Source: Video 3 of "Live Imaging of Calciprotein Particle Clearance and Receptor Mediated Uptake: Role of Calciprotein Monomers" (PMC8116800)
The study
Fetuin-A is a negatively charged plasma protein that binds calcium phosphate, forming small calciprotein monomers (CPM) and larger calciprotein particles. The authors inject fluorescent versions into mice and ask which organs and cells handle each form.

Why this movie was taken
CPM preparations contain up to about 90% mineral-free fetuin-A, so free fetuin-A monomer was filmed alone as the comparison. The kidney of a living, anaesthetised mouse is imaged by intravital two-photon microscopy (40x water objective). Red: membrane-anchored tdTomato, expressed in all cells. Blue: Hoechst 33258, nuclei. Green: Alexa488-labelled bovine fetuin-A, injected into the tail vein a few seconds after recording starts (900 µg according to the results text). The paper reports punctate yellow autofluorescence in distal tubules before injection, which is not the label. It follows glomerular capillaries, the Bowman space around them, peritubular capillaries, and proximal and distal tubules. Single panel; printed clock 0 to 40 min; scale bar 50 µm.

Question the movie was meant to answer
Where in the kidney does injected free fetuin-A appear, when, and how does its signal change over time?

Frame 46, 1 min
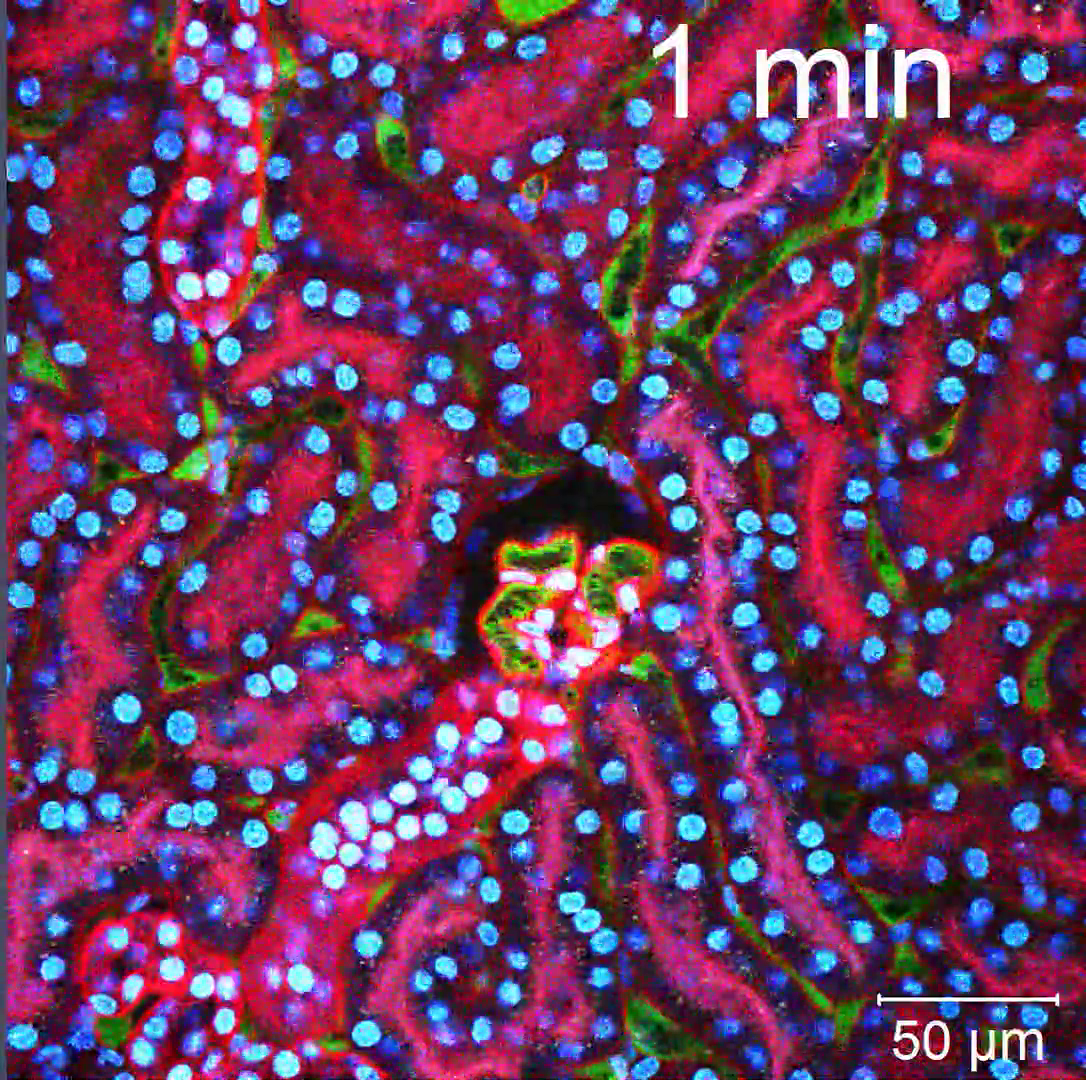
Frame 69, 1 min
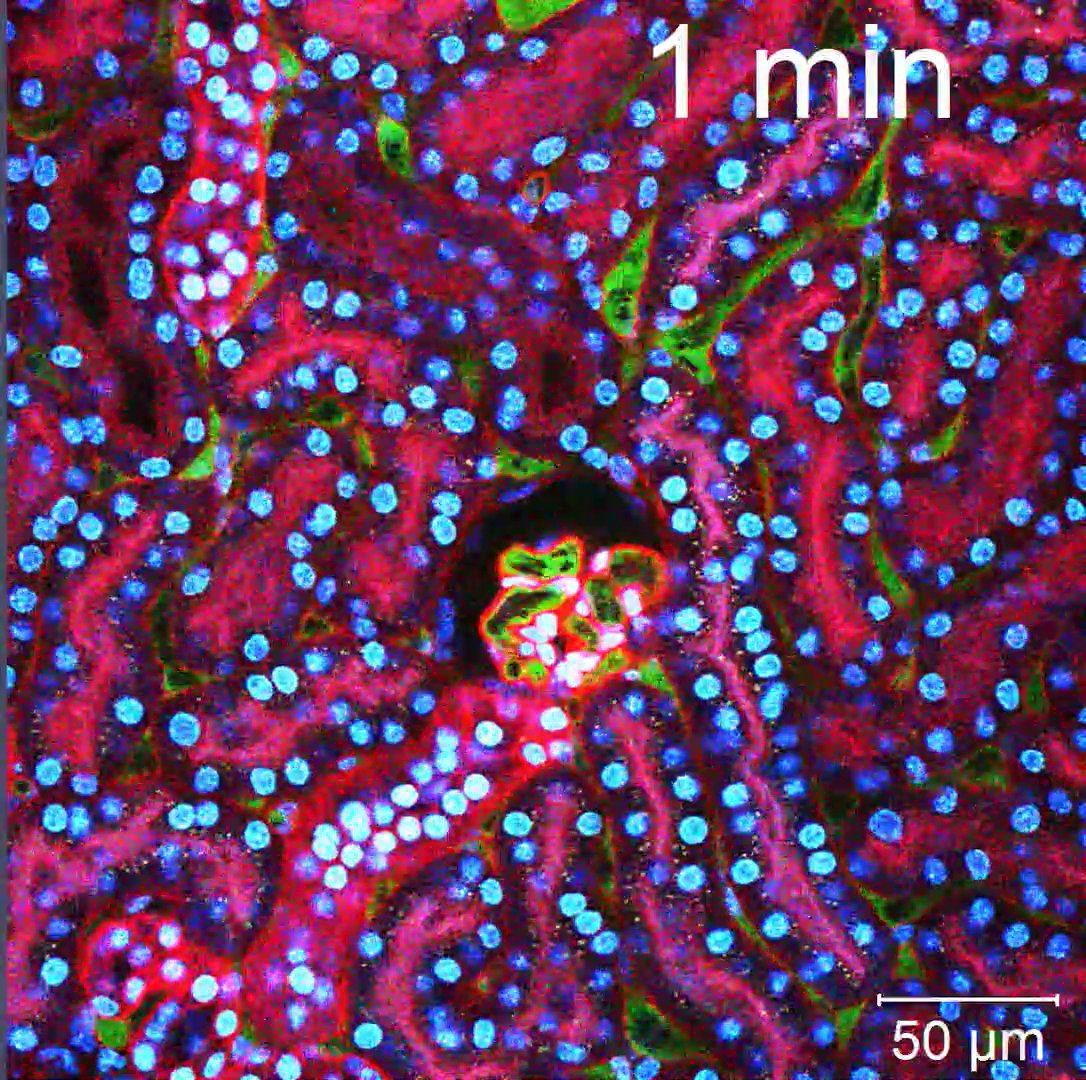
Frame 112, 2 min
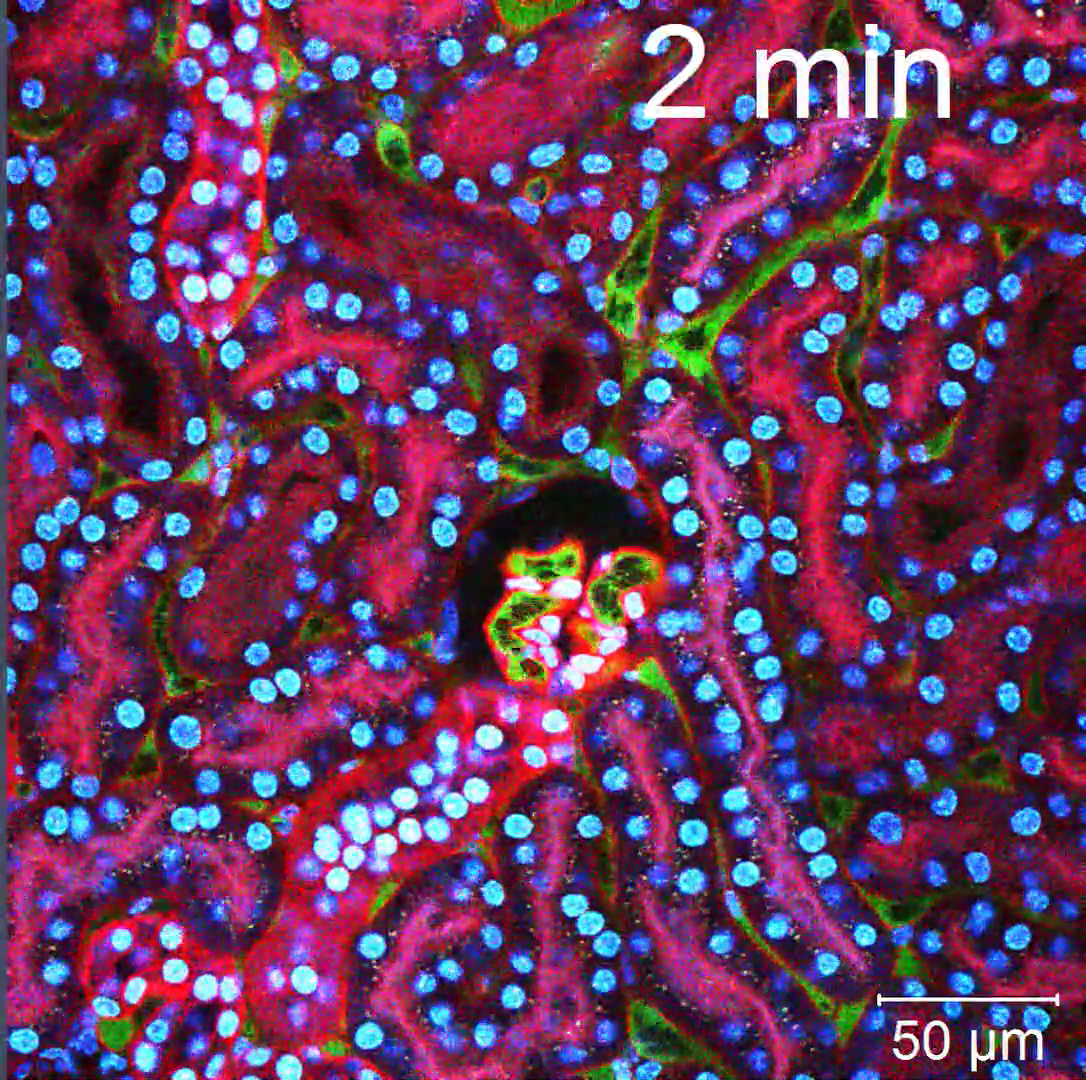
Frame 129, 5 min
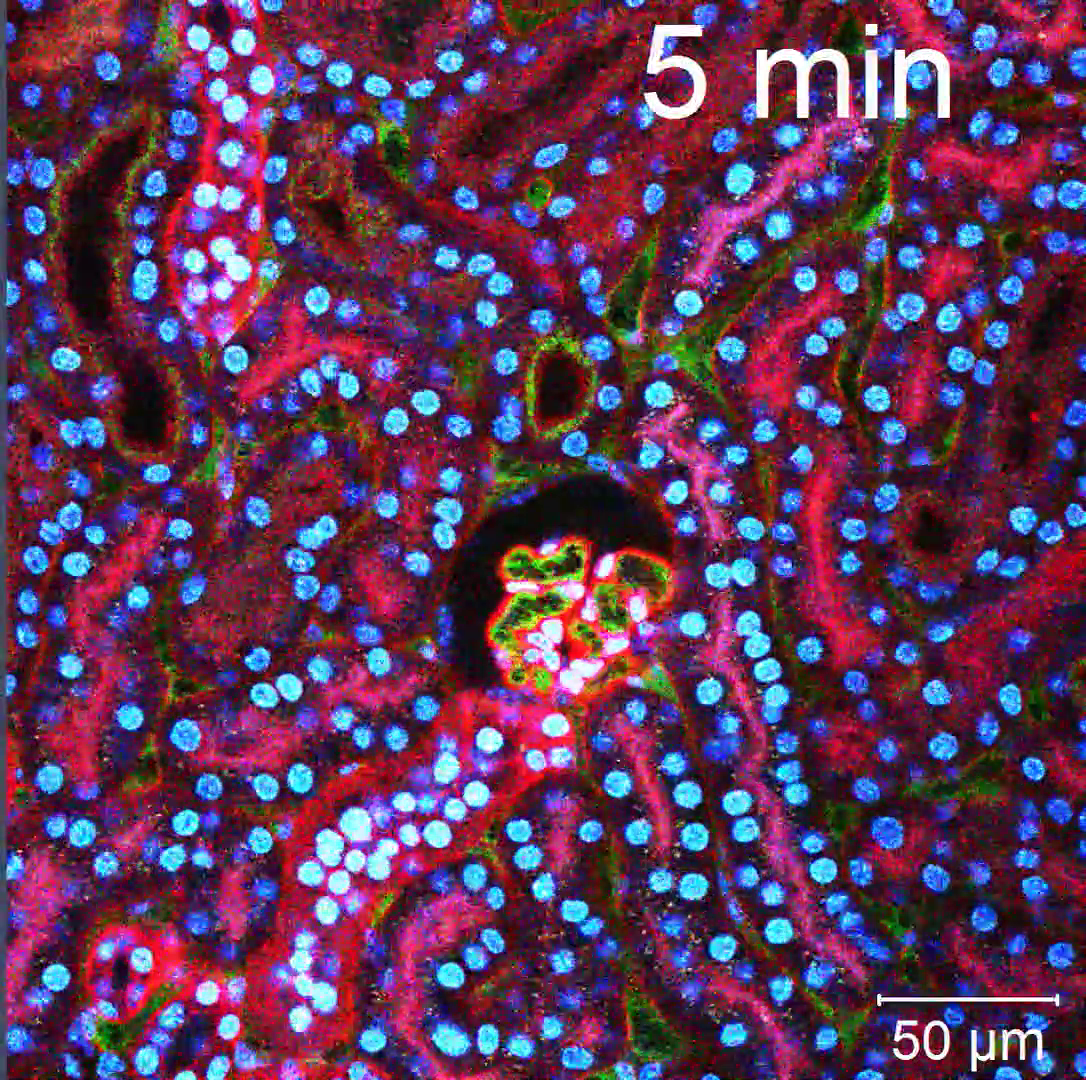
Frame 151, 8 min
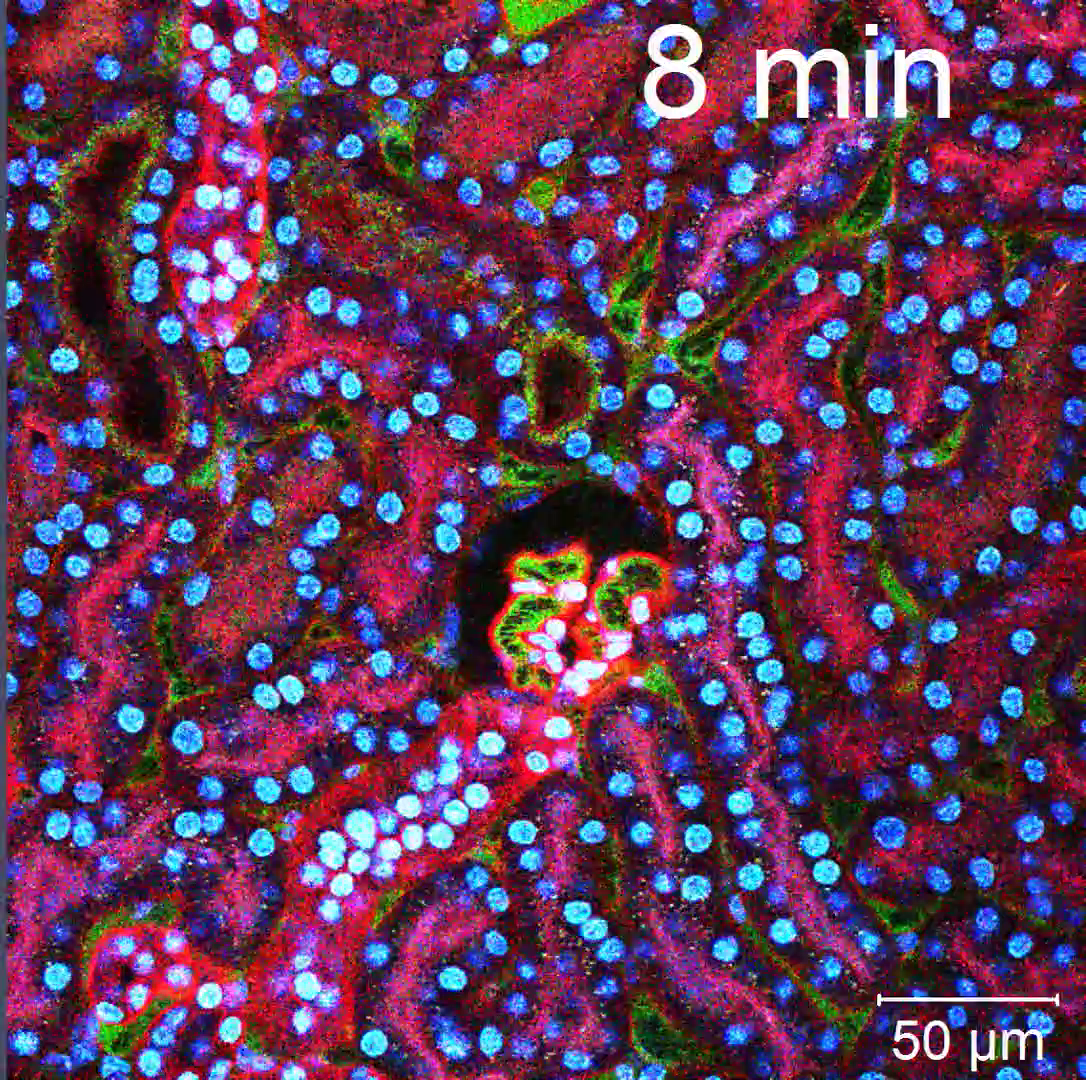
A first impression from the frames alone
The luminal pulse of label and lasting cell uptake are dissociated. Seen: the upper-left tubule opens with no clear labelled pulse, yet its cells later build a strong apical band. Tubules near the right edge and left of the glomerulus carry a faint pulse but form no comparable granular band. Plasma stays labelled after the pulse ends. Inference: the pulse and the captured material may be different species, for example fast-filtered free dye or fragments, then a slow invisible leak of fetuin-A that receptors retrieve. This matters for the paper's comparison because luminal signal and cell signal would then report different molecules. An alternative is a pulse in the upper-left tubule too dilute or too brief to detect, together with low receptor capacity in the pulse-only segments.

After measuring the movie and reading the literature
Brief tubule flash does not predict lasting uptake
When collapsed mouse kidney tubules reopened after an injection of labelled fetuin-A, many flashed green for a few seconds, and in the two movies that could be measured the size of that flash did not predict which tubule cells later held label; why is untested.

What cannot be tested comes first: no movie has free dye, dextran, vehicle or a segment marker, so nothing here shows which molecule makes which signal, or why lumens open.

Before injection the superficial tubules in this kidney are collapsed. Label reaches the glomerulus at frame 13, and the lumens then open one after another, upper-left first and top last. In 8 of 10 lumen ROIs opening comes with a green flash lasting a few seconds, 19 to 51 grey levels over a noise near 1, without a matching rise in red or blue. The two exceptions are one tubule, the upper-left, and its only sharp blip falls on a motion frame, so a small flash there cannot be ruled out.

Cells holding label at 40 min are not those with the biggest flash. Upper-left, above-glomerulus and winding segments build bright granular bands (ring 74-159); the others reach 33-62 and are diffuse. Flash and uptake are unrelated within the power of 10 dependent ROIs (rho -0.33, p=0.35). The first reader overstated the split: two segments show both, and flash-only tubules do keep diffuse label.

Video 2 repeats the key case in one tubule (2 of 16 ROIs): joined to the glomerulus, first to open, no flash, strong late label. Overall 9 of 16 ROIs flash, again without relation to later label (rho -0.22, p=0.41). Two late-opening ROIs lack a flash and take up little, and the most labelled ROI does flash. Video 1 cannot test it.

Two molecules are not needed. Bowman space carries weak label from about 20 s after arrival to the end, as the paper plots. Summed over 40 min this outweighs one flash by about fifty-fold or more, if that Bowman space is typical. Early tubule is known to take most filtered protein, so capacity and long supply suffice. But opening order, my only stand-in for position, does not significantly predict uptake in either movie (p=0.09, p=0.27), and flash growth with opening order fails in Video 2. I therefore hold this explanation at about 55%.

A fast-filtered dye or fragment fraction stays possible, about 20%: plasma stays labelled after the flash, and I found no free-dye check in the Methods passages read.

The paper reports uptake in the same tubules and continuous filtration; in the text, Figures 1-3 and supplement file I opened there is no flash or serial opening. The modest lesson, for these two movies: early luminal brightness should not be read as a measure of what the cells retain.

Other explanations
1. Two species: fast-filtered free dye or fragments make the flash, intact fetuin-A makes the band (about 20%). For: flash ends while plasma stays labelled; the Methods passages read mention no free-dye check. Against: Bowman space shows a rise and plateau and no flash; flash-only tubules keep label; the exposure sum makes a second species unnecessary. Untested, not excluded.

2. UL flash missed, being dilute, brief, out of plane or lost in the motion frame (about 15% as the whole story for UL). For: one tubule, small rise before opening. Against: a flashless, strongly labelled tubule also occurs in Video 2.

3. Degradation products released upstream and retaken downstream (PMC9522658) add to label in flash-only tubules after 4-5 min. Possible, but that rise coincides with lumen closure; cannot explain the flash at about 1 min.

4. Flash is endogenous green luminal fluorescence flushed by flow. Not excluded by timing, since every opening follows injection; blue and red do not rise with it. An uninjected or vehicle control is missing.

5. Bleed-through, focus or compression: rejected for the strong Video 3 flashes. Video 2 flashes rest on a blue-based correction and are less secure.

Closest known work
Nearest, opened in passages: PMC9522658. Same: filtered labelled proteins are taken up in S1; small peptides pass S1 and are taken up in S2; delayed S2 signal follows S1 degradation. Differs: other proteins, fast plasma clearance, no flash at lumen opening.

PMC8988037, opened in passages: early S1 mainly responsible for albumin reabsorption; receptor-mediated in S1, mainly fluid-phase in S2/S3; water removal concentrates dextran in distal tubule and collecting duct. Differs: no fetuin-A.

PMC8210690, opened in passages: an inert dye bolus moves along the proximal tubule and is used to measure filtration. Same: moving luminal signal. Differs: no uptake.

PMC6218873: could not be opened; known only through the review.

Left as new: only the description, for fetuin-A in two movies, of a flash at lumen reopening whose size shows no detectable relation to later uptake.

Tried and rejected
Plain green difference maps hid the flash because opening removes brush-border background; a red-based (Video 3) or blue-based (Video 2) correction was needed. First Bowman-space ROI overlapped a capillary; replaced. UL blip at frame 46 rejected as motion. Flash growth with opening order dropped as a rule (Video 2). Opening order as a stand-alone predictor of uptake dropped: not significant in either movie. A small Video 2 ROI with a +21 flash (210 px) was excluded from the n=16 by size. The ring of the non-opening control includes capillary signal, so its luminal ROI was used.

